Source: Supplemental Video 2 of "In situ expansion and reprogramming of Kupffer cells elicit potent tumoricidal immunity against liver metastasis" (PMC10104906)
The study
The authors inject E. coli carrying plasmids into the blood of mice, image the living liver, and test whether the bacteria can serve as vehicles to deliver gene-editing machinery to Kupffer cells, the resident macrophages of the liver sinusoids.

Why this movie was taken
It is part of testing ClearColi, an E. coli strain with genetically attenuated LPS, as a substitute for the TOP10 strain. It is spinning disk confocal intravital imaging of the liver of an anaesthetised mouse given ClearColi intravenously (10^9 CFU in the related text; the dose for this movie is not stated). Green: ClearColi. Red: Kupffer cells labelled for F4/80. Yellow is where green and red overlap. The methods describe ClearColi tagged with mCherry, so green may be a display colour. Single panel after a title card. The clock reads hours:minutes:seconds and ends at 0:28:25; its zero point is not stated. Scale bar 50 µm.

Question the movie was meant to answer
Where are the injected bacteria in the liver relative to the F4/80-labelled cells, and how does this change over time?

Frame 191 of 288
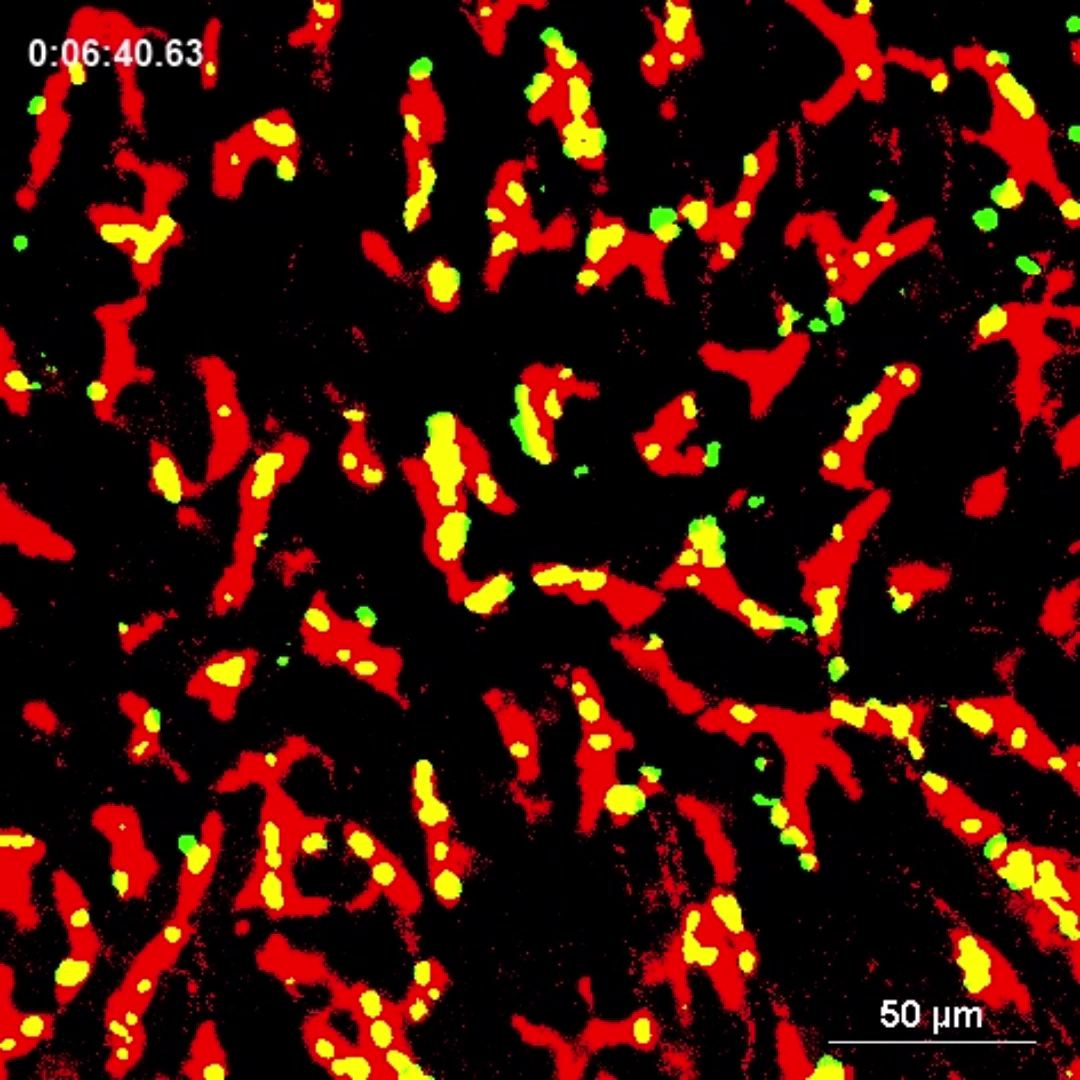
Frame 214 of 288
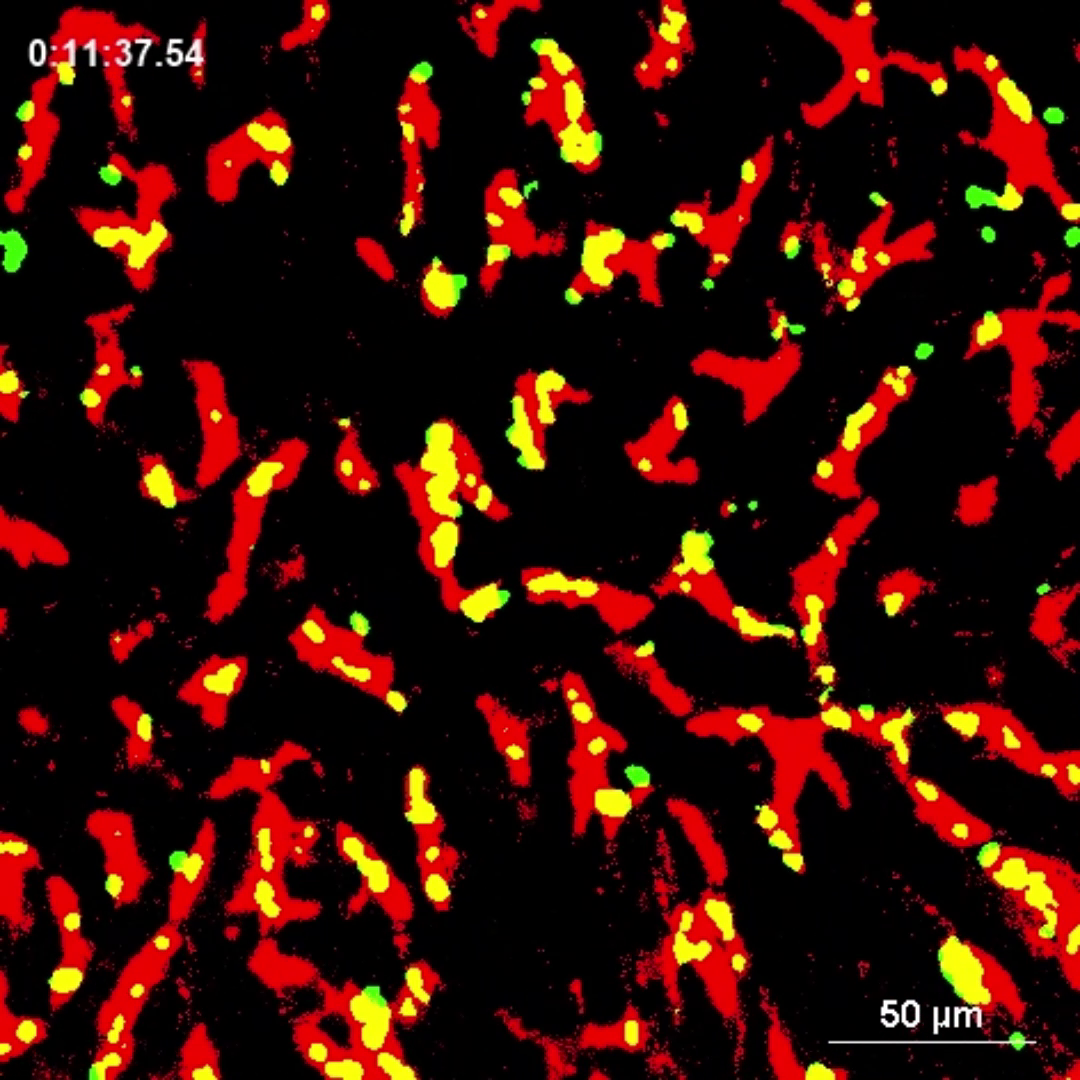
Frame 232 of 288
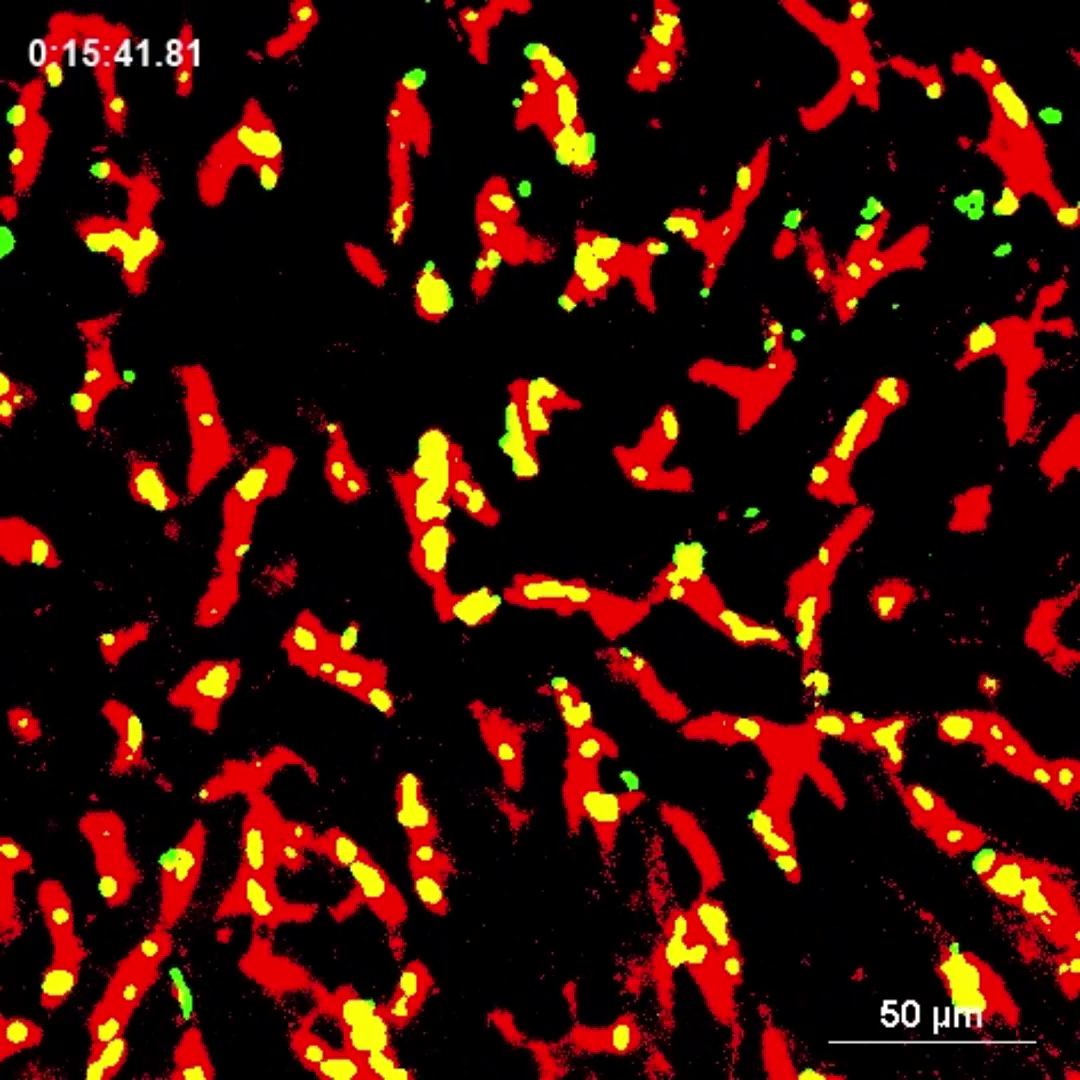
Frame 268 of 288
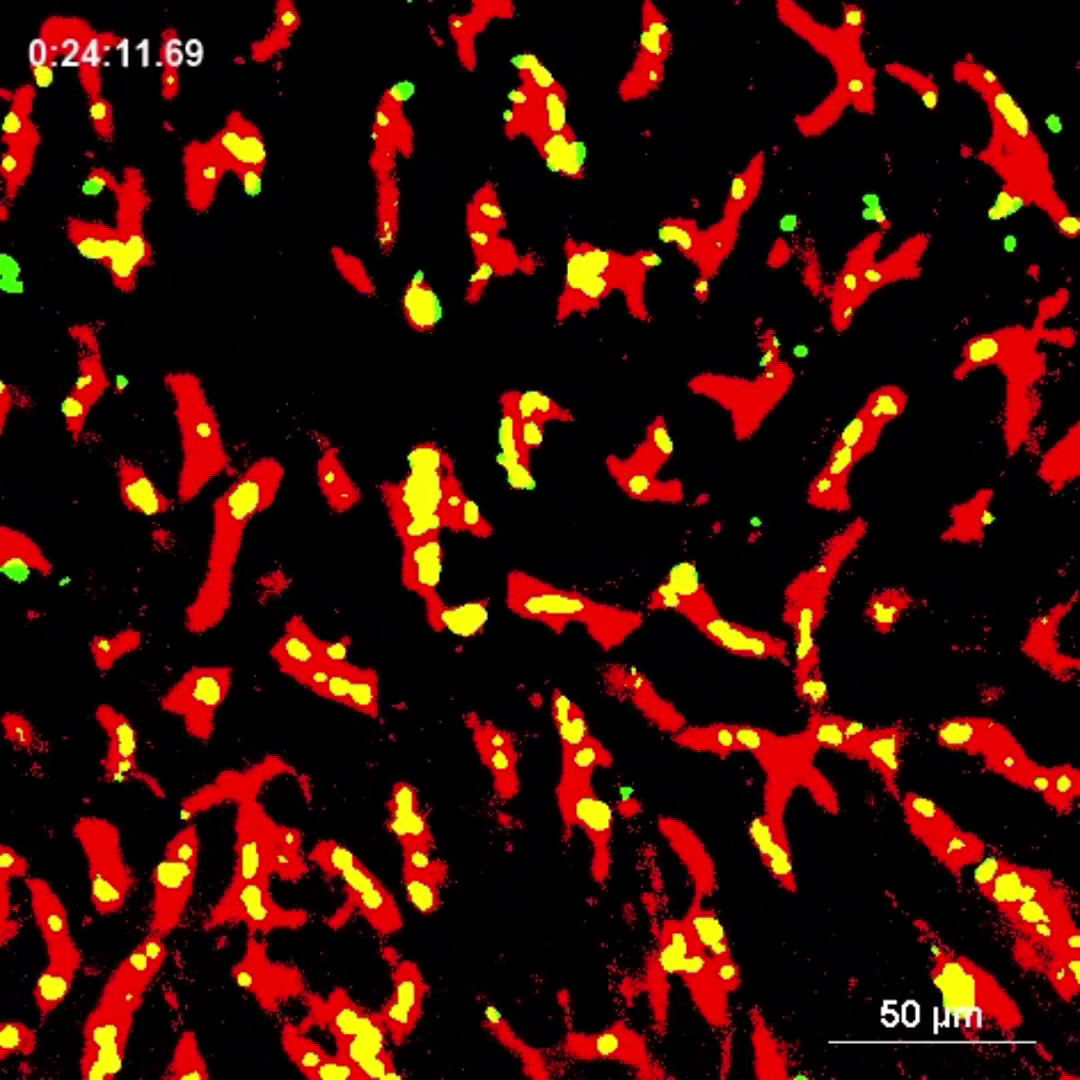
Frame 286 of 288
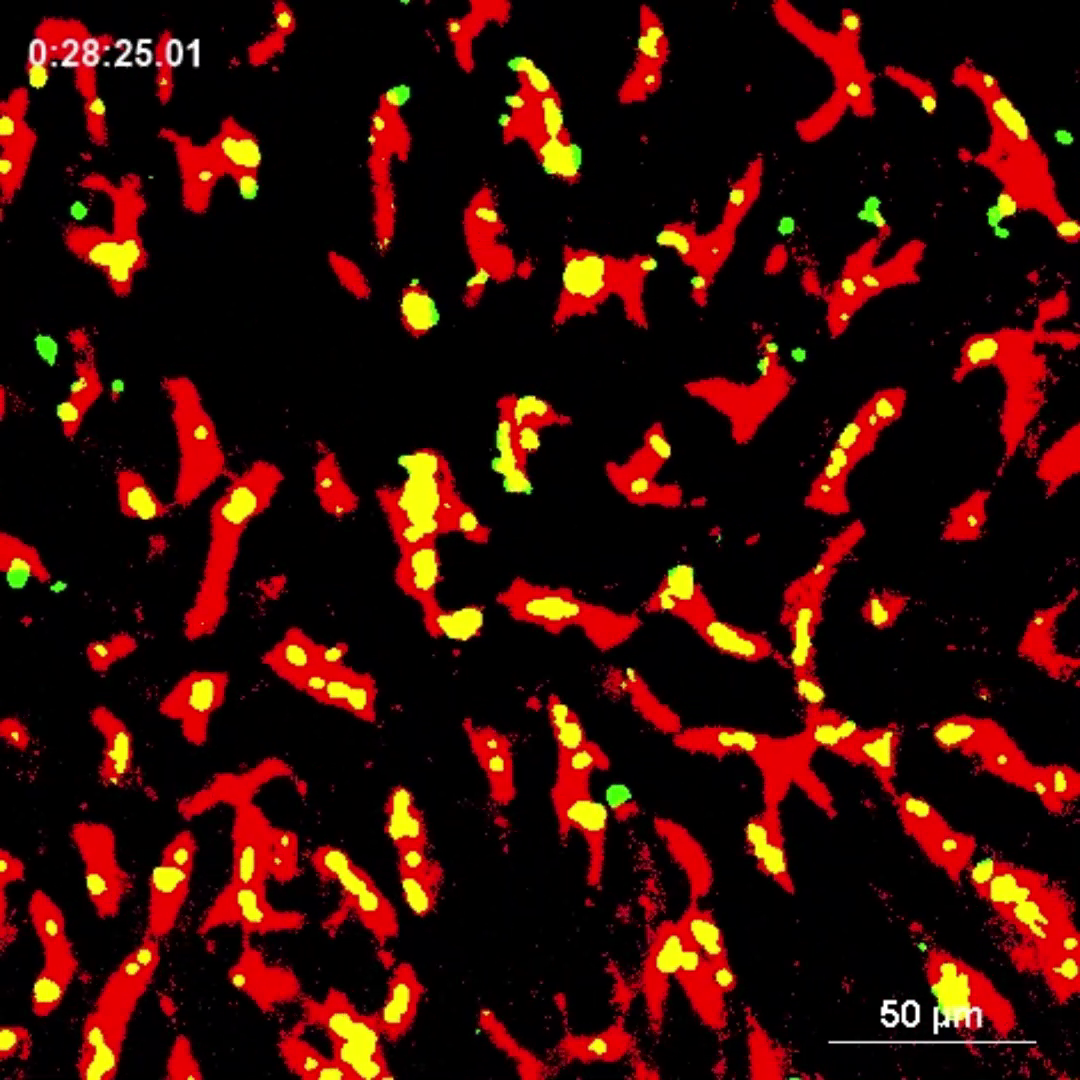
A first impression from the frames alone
An uncovered bacterial clump travels through the liver at crawling speed and becomes compact. Frames: the clump enters from the field edge, is bent at 25:59 and compact by 28:25, and moves about 13 µm in the last three minutes without F4/80. Knowledge: this is far slower than sinusoidal flow and fits leukocyte crawling. Inference: a neutrophil or monocyte probably carries it, with the shape change reflecting the carrier's. For a Kupffer-directed vehicle this would be off-target delivery. Late appearance, long after the arrival burst, could mean that recruited cells join in despite attenuated LPS.

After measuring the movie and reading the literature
A bacterial clump creeps outside labelled liver macrophages
In one movie of a mouse liver after bacteria were injected, 2 of 37 tracked bacterial spots outside the labelled macrophages crept steadily along one path in opposite directions at different times, which fits bacteria riding on an unlabelled crawling immune cell, but no label tested that.

What cannot be tested comes first. The movie has no leukocyte label, vessel dye or optical stack, so the carrier is an inference. The paper's own labelled counts, in other fields, put neutrophils near 0-1% of trapped bacteria, and in the crops I opened no Ly6G cell was clearly full of bacteria.

The clump itself is real. After drift correction it travels 12.6 µm in 3.0 minutes, 4.2 µm/min, with at most 1% of its pixels on F4/80. Tissue drift over that time is about 0.7 µm, and bacteria held in Kupffer cells jitter at a median 0.4 µm/min. Its outline goes from hooked to oval; the loss of area may be only threshold or focus.

Such movers are few. Two of 37 tracked objects outside F4/80 made long straight runs. The other, at frames 201-212, used the same path in reverse, 18.5 µm at about 7 µm/min. Steady seepage in a half-blocked vessel cannot send cargo both ways, whereas crawling cells can. But this is one pair about 12 minutes apart, so flow may have reversed, and both runs may belong to one body that left and returned.

In the TOP10 movie at 10^9, one of 29 tracks shows nearly still specks becoming a compact, tailed body that moves at about 3.9 µm/min and then fades. It resembles a phagocyte collecting bacteria, but fading leaves focus change open. At 10^8 there was one brief mover, at 10^7 none.

The original account is weaker on timing. A green body occupied the clump's tissue position from 11:38 until it slipped past the field edge, so late recruitment is not shown; a cell already in the liver would do.

I put a crawling F4/80-negative leukocyte at about 70%, a free clump in slow or reversing flow at 15%, and a weakly stained macrophage at 10%. The speed lies below published monocyte patrolling speeds in other vessels, which is one reason not to name the cell.

The source paper reports capture by Kupffer cells; its Supplemental Figure 4A appears to use this field, and nothing I inspected tracks moving clumps. A couple of carriers beside some 114-136 green objects on Kupffer cells would not contradict its counts. In liver, adenovirus vectors were already reported leaving on migrating neutrophils, so only the bacterial cargo and two-way path remain as news. Ly6G and CX3CR1 labels with a plasma dye would settle it.

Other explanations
1. Free aggregate pushed by slow or reversing flow: about 15%. For: low-F4/80 zone, no plasma dye, opposed runs not simultaneous. Against: shape change, same path both ways, speed of crawling cells.
2. F4/80-low macrophage or KC process moving: about 10%. For: red is thresholded, so weak label looks black; the clump ends about 3 µm from a red cell. Against: whole-body travel; KCs are described as sessile.
3. Mislinked objects: about 3% for the late clump, smooth over ten images; much more likely for the link to the 214-240 body.
4. Focus or threshold change: about 2% for the movement, as neighbours stay put; a sufficient explanation for the area loss.
5. Bulk drift: excluded, about 0.7 µm against 12.6 µm.

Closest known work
Nearest: PMC9313019 (opened), intravital mouse liver with intravenous adenovirus vectors. Same: a KC-captured vector taken up by neutrophils and leaving 'on migrating neutrophils'. Differs: virus, not bacteria; taken from KC membranes; neutrophils were labelled. Left as new: only the cargo, an E. coli delivery vehicle, and the both-ways path, with the carrier unproven.
PMC8089477 (opened): neutrophils carrying heat-inactivated E. coli, in lung and spleen; not liver.
PMC4389265 (opened): neutrophils crawl in liver sinusoids after S. aureus, recruitment from 1 h; no cargo described in passages read.
PMC5742122 (opened): patrolling monocytes 7.5-36 µm/min in other vascular beds, with or against flow; our 4.2 µm/min is below that range.
PMC7527534 (opened): iNKT cells patrol liver sinusoids without directional bias; neutrophils dispensable for early bacterial control.
PMC13722319 (opened): KCs sessile; neutrophils recruited.

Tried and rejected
Drift: about 35 px over the whole movie, too small during the event. Repeated frames: handled by distinct images. New arrival at 24 min: weakened by the earlier body at the same place. Whole-track speed: rejected for edge clipping. Compaction by area: rejected for thresholding. Most other main-movie tracks: local jitter or stationary. TOP10 10^9: eight other tracks passed the 7 µm net cut but were less straight (0.25-0.86) and were not inspected one by one; the 10^8 mover could be flow or focus. A first TOP10 script failed. Late searches found no closer paper; search covers titles and abstracts only.

